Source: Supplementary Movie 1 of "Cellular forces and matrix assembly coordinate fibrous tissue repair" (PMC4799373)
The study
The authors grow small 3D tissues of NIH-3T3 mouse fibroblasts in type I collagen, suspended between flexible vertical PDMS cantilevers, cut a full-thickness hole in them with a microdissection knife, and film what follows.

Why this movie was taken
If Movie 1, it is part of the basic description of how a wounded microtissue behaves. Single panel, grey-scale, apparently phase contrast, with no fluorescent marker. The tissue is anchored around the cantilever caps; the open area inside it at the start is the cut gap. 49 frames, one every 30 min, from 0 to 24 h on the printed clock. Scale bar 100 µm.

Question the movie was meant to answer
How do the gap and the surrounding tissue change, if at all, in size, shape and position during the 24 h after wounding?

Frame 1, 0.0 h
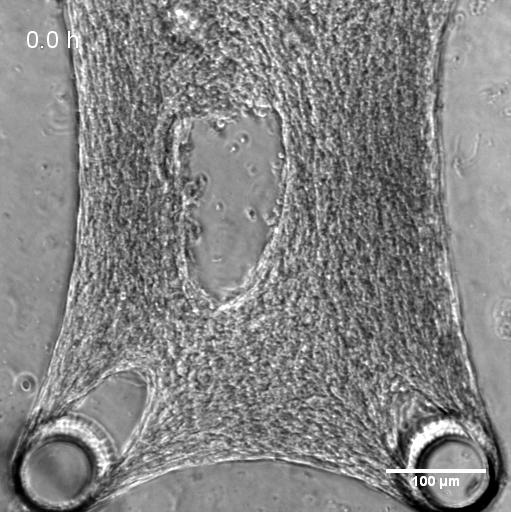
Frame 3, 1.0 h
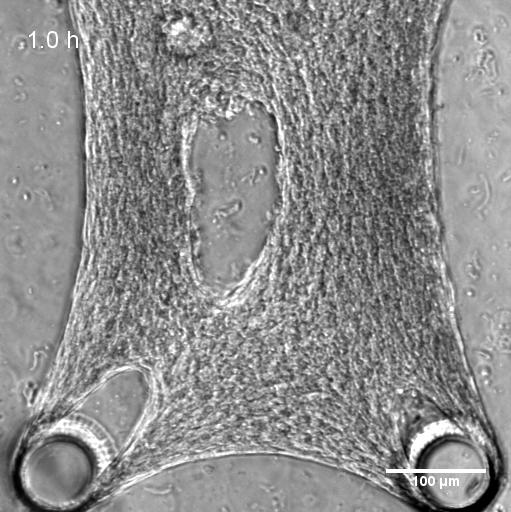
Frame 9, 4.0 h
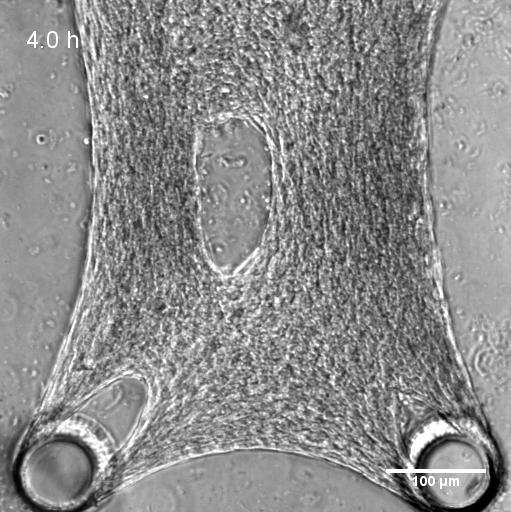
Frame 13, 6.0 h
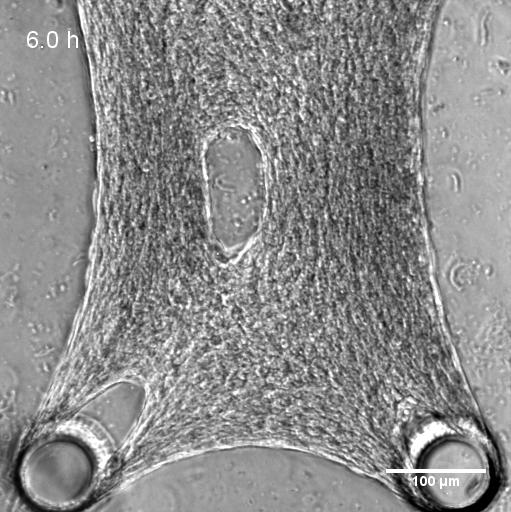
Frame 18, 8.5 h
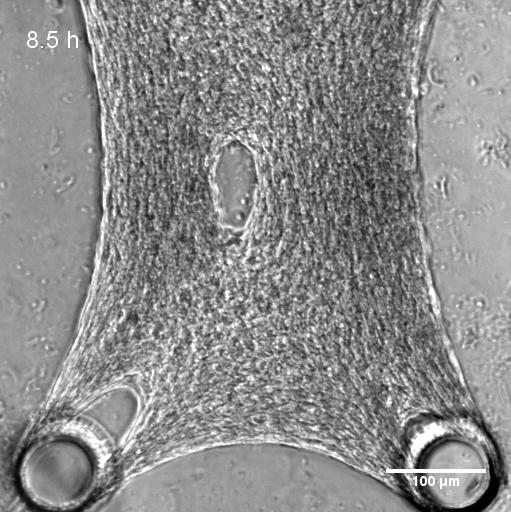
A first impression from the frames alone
Tissue width hardly compacts while the gap is open; compaction begins only after closure, although the waist narrows smoothly throughout. Seen: I subtracted gap width from waist width using the note values. The tissue flanking the gap spans roughly 265 µm at 0 h and is about the same at 1 and 4 h. It rises to about 285 µm around closure, then falls to about 275 µm by 23.5 h. Of the roughly 95 µm of gap width, about three quarters was therefore removed by inward shift of nearly constant-width flanks and about one quarter by added or spreading tissue. Inference: the outer border moves smoothly while the internal process changes. Flanks first translate into a void and later truly compact. A contraction programme that ignores the wound could produce this, but so could a rim that draws the flanks inward and is later replaced by bulk compaction.

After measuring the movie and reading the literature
Tissue beside wounds often squeezes before closure
As a cut in a small fibroblast tissue closes, the total width of tissue beside the hole changes little at first, but in 7 of 10 flanks followed the tissue was already squeezed at least 3% while the hole was open, hidden in part by new tissue at the hole's edge.

What could not be tested comes first: there is no uncut tissue and no thickness stack, so the cause of the movement stays open, and Figs 4 and 5 of the source were not opened.

The cut tissue is a sheet held at its corners by posts. As the hole shuts, the waist also narrows. The first reader subtracted one from the other, found a nearly constant tissue width while the hole was open, and inferred that flanks first slide and only later compact.

The subtraction holds in this movie: 260 µm of tissue at 0 h, 258 at 4 h, 276 at 10 h, about 295 at closure and 280 at 24 h. About 60% of the lost gap is inward shift and 40% net gain. A sibling movie (1 of 1 with both edges visible) gives 253, 236, 280 and 274 µm, so there the width first falls 7% and the late fall is marginal.

Constant net width does not mean no squeezing. Image texture was followed inside each flank with a method that recovered imposed strains. In 7 of 10 flanks in 5 movies, the flank had shortened by 3% or more while the gap was open. The 3 exceptions include the left flank of the main movie, which slides almost rigidly and shortens only after closure, as the reader proposed. Of 4 flanks that can be followed across closure, 1 fits the proposed switch. The others show no step in 4-h windows, although period-averaged rates after closure are higher in some fits, which counts against me. In 2 of 2 movies measured, the rim band grows by 30-45 µm. This resembles the reader's own refuting case, squeezing hidden by tissue added at the rim.

The labelled-collagen movie tracks matrix rather than cells. Its flanks shorten 5-7% in 4 h, possibly settling after the cut, then not for 20 h, while still approaching. Full-width tissue above and below the hole shortens more than the flanks in 3 of 3 movies, though single segments break the order. That the caps carry the flanks inward is inference.

The source paper already describes whole-tissue contraction followed by filling of a collagen-free gap, and tension peaking before closure. In Figs 1-3 and the supplement legends it gives no flank width or strain. Searches and the nearest opened follow-up, PMC10017124, gave none either. Verdict: observation real, interpretation partly supported, modest novelty. Limits: one tissue per movie and unknown drug status of the twins.

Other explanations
1) True switch: flanks translate while open, compact after closure (first reader). For: main left flank, 1 of 4 testable; whole-period average rates rise after closure in 3 of 4. Against: main right and both s8 flanks shorten before closure, with no step at closure in 4-h windows. About 20%.
2) Rim pull (purse-string-like) draws flanks in. For: inner lines approach in all 5 movies. Against: lasting transverse stretch is absent or small (+1 to +3% at 4-8 h in main; +2% right flank of s5); the paper reports discontinuous myosin at the edge. Not directly testable. About 10%.
3) Artefact of edges, debris or drift. Two edge methods and kymographs agree in shape. About 5%; the exact shift/gain split remains edge-dependent.
4) Texture reports migrating cells, not matrix. Applies to 4 of the 5 tracked movies; only s6 follows matrix. It could change magnitudes.

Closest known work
PMC4799373 (source, opened): same tissues; early whole-tissue and collagen contraction, then provisional-matrix filling. Left as new: numbers for flank strain, the width budget and the caps-versus-flanks comparison. PMC10017124 (opened, selected passages): nearest other paper; knife versus laser wounds in similar 3T3 microtissues, measuring gap area, closure rates and fibre damage at the edge; no flank strain or width budget in the passages read. Openings of abstracts only: PMC8060400 (FAK forces in a 3D wound model), PMC9911700 (stress and strain in unwounded light-driven microtissues), PMC6498124 (matrix tension in an in vitro wound model).

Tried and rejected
First texture segmentation was misled by debris; a debris-suppressing one still underestimated the early gap, so edges were traced by dynamic programming. Regression strains are noisier in 0-4 h (±1 to 3%) than Lagrangian spans; their higher post-closure averages are reported as evidence against. Drift rejected for the main movie; in s8 the left post could not be matched (correlation about 0.3), the right was stable. A step in compaction at closure was sought in 4 flanks; only main left fits one. Uncut control and thickness: not available. Caps and flanks are compared on different rows, so taper and axial flow may contribute; main flanks also shorten axially (-7 and -12% by 15.5 h).

